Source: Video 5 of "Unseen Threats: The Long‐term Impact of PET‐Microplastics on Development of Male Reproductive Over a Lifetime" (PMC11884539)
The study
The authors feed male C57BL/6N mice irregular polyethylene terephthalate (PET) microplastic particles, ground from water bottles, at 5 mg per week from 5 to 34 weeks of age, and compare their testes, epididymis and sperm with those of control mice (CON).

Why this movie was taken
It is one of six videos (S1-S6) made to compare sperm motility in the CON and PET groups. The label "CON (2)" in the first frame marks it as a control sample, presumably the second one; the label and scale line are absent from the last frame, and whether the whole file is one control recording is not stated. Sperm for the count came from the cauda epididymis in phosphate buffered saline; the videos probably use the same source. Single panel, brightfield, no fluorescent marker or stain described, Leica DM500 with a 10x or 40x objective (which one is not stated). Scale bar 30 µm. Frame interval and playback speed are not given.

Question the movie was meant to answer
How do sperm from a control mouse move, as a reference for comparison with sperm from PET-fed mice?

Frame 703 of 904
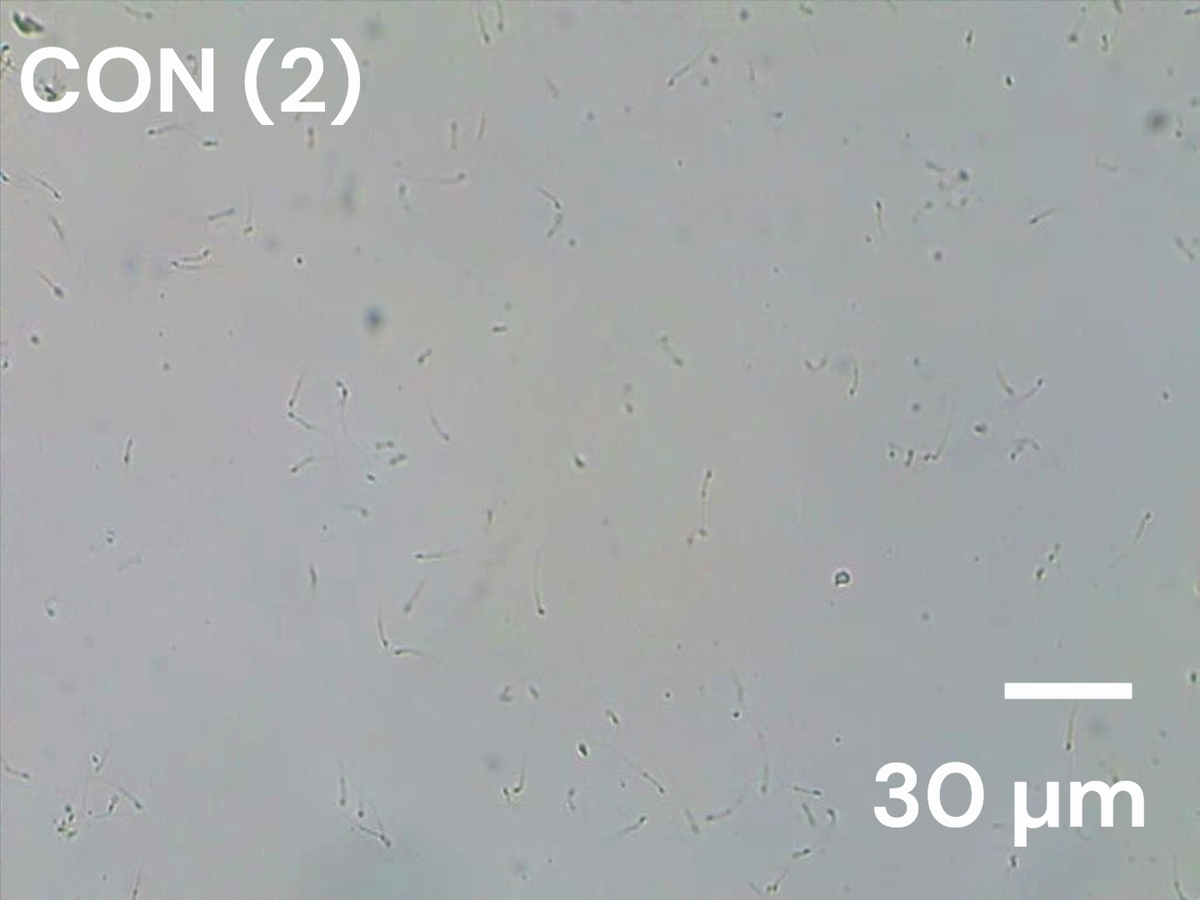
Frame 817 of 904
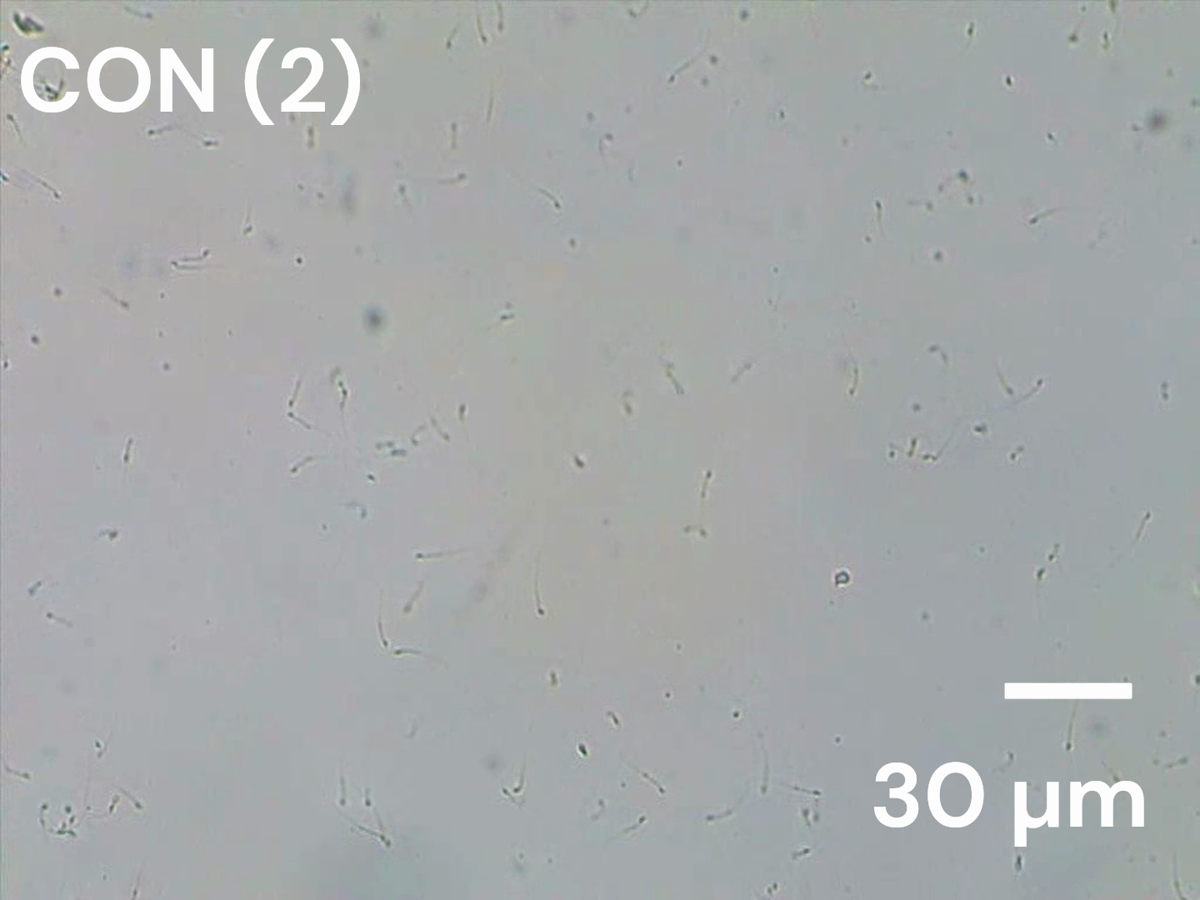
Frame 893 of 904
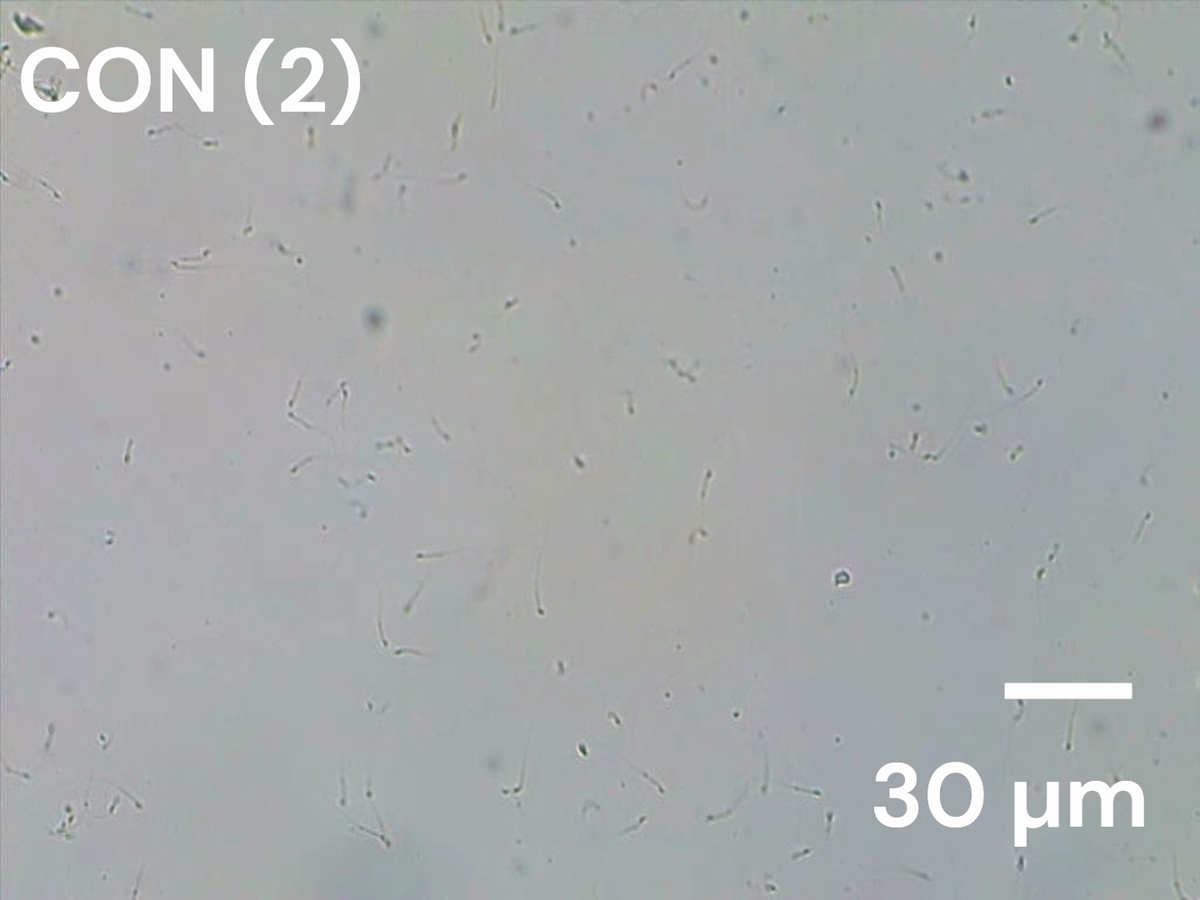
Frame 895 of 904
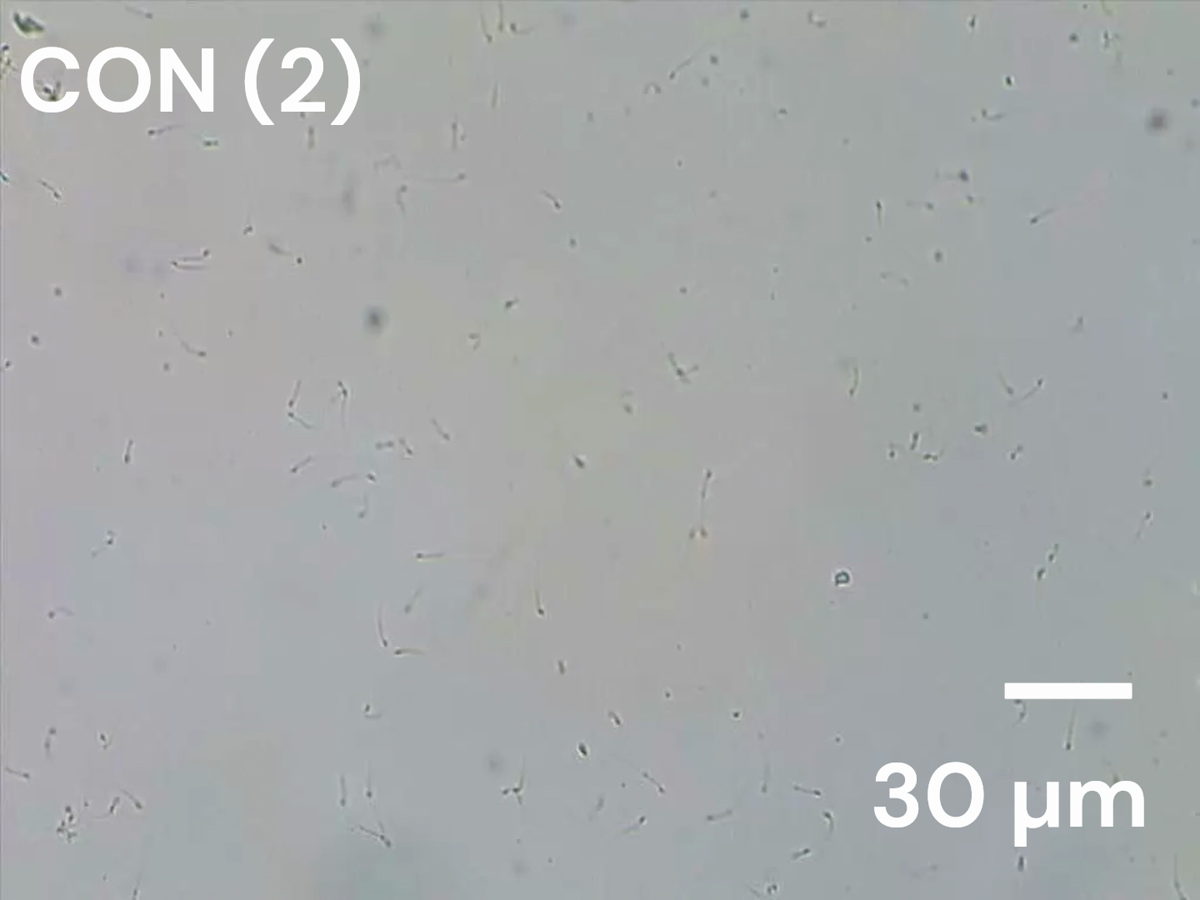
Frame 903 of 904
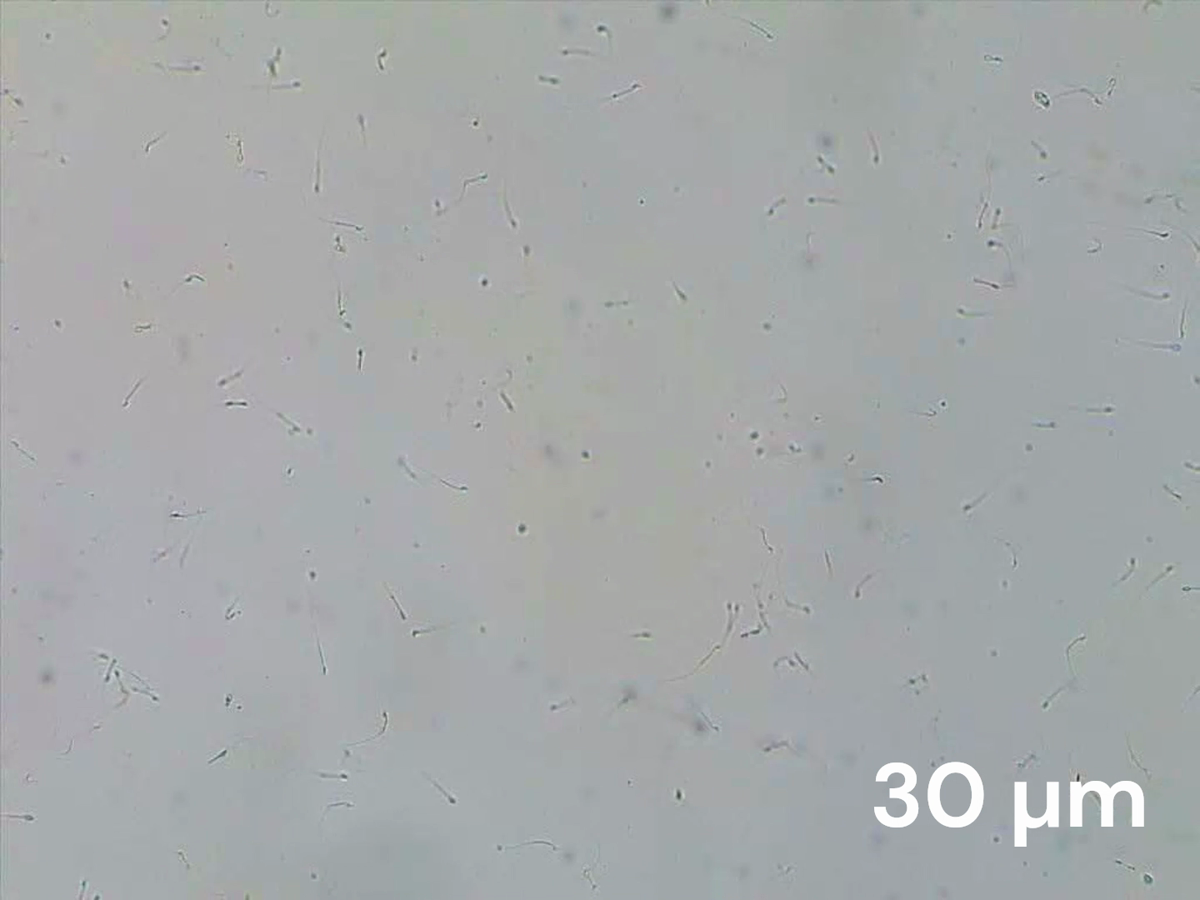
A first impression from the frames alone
The control file ends with a different, unlabelled field. Seen: at frame 903 all fixed cells and round bodies are replaced at once, and the CON label and scale line are gone although the '30 µm' text remains. The broad dark patch near the lower edge seems to stay, which suggests the same microscope and camera. The earlier notes also record that the files labelled CON (1) and CON (3) repeat this recording with the same ending; that cannot be checked from this file alone. Inference: this is an editing splice, so group identity at the end is unknown, and if the duplication holds the three files are not independent controls.

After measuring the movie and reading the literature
Three control sperm videos are one recording
The three supplementary videos labelled as control sperm 1, 2 and 3 show the same recording frame for frame, and all three end with the same unlabelled frame of a different field, probably left over from video editing.

The six videos are what the paper cites for its statement that sperm from PET-fed mice move less; the passages read give no motility number. Whether the control videos are three samples or one therefore matters. Original recordings and file metadata were not available, so how the files were made is inferred.

The ending is as described, with one correction. In CON (2) the same sperm and debris, label and bar remain through frame 901; only frame 903 of those decoded shows another field, with '30 µm' left on. Neighbour correlation, normally 0.887, drops to 0.01. The new field shares the background shading, but so do the PET files, so this points to the same optics and not to the same sample. It matches no other footage sampled.

The larger claim, which the first reader could not check, holds in 3 of 3 control files. Across all 452 decoded frames, no pair falls below a correlation of 0.978. Similar samples cannot explain this: with everything stationary removed, the moving sperm still agree at 0.979-0.994, fall to about 0.70 at a shift of one decoded frame, and are near zero for the three unrelated pairs tested. At full resolution no sampled pixel differs by more than 10 grey levels, whereas a one-frame shift typically reaches 46 and unrelated files over 100. The files are not bit-identical: equal pixels drop to 59% in one frame pair, which I attribute to separate compression without having tested it. The last field is also the same in all three. The three PET files are different recordings and lack it.

Overlay behaviour suggests how the tail arose. In PET (3) the picture turns black while label and bar remain; in PET (1) bar, label and text disappear over unchanged footage. Layers of unequal length in an editor would do this, and in the control exports the overrun would expose another clip.

The text and supplement passages read do not mention reuse; Figure 4G shows one still per group and a count chart, and the graphical abstract and Figure 2 show no movie frames. No correction was found in a limited search. The nearest known kind is simple duplication, where honest error is considered most likely.

Counts, hormones and histology are untouched. The claim of lower motility is not refuted either: my crude motion measure did not separate the groups and is confounded by drift. What changes is that the control video evidence is one recording, and the last field should not be assigned to any group. This is a record-keeping artefact, not a sperm phenomenon.

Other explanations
1. Three control samples that look alike: excluded; moving parts agree at zero shift and drop with a one-frame shift. <1%.
2. Same sample filmed three times, or three segments of one recording: excluded, since the moments are the same. <1%.
3. Stage move or refocus causing the switch at 903: label and bar vanish with the field and the switch falls at the same frame in 3 of 3 CON files. About 3%. That the last field is another part of the same slide is a separate question and is not excluded.
4. The numbers (1)-(3) mean copies, not replicates: the passages read do not define them, but the three PET numbers are three different recordings. About 5%; the duplication would stand, and only 'not independent controls' would lose force.
5. Repository or decoder delivering one file three times: the burned-in labels differ. <1%.
6. Tail is a real second control field: possible. It is crowded (164-165 dark objects; CON median 121-122, PET medians 101, 92, 48). But it is denser than the control body too, and three PET recordings are no basis for assigning a group by density.

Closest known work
Nearest opened: PMC4941872 (Bik et al. 2016, mBio; passages read). 3.8% of 20,621 papers had problematic figures; category I, simple duplication, is identical panels purporting to be different conditions, most likely honest error but possibly misconduct. Same: one source under several labels. Different: figures there; here videos, numbered replicates within one condition, and a shared stray tail. What is left as new is only this instance.
PMC11598153 (PET particles in mice; passages read): reports decreased sperm quality. The word 'motility' does not occur in it. It does not bear on these files.
PMC12505991 (publisher image screening; not opened, abstract seen): same general problem for images.
PMC6696699 (mammalian sperm dimensions; passages read): gave no usable lengths for a scale check.

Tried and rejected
First whole-set script returned nothing, redone in checks. Part of a check failed, rerun as a check. Fraction of identical pixels dropped as the main test because a one-frame shift also scores high; maximum difference and moving-part correlation used instead. Background shading dropped as evidence of sample identity, as all files share it. Scale bar check: bar 127 px, median dark object about 14 px or 3.3 µm by the bar in CON; objects mix heads, midpieces and debris and no reference length was found, so no claim. Motility comparison by residual variance (CON 1.68, PET 1.91, 1.71, 0.85) does not show a uniform fall in PET, but PET (1) and (2) drift, so it neither supports nor refutes the paper. Searches for a correction or a comparable video case found none.

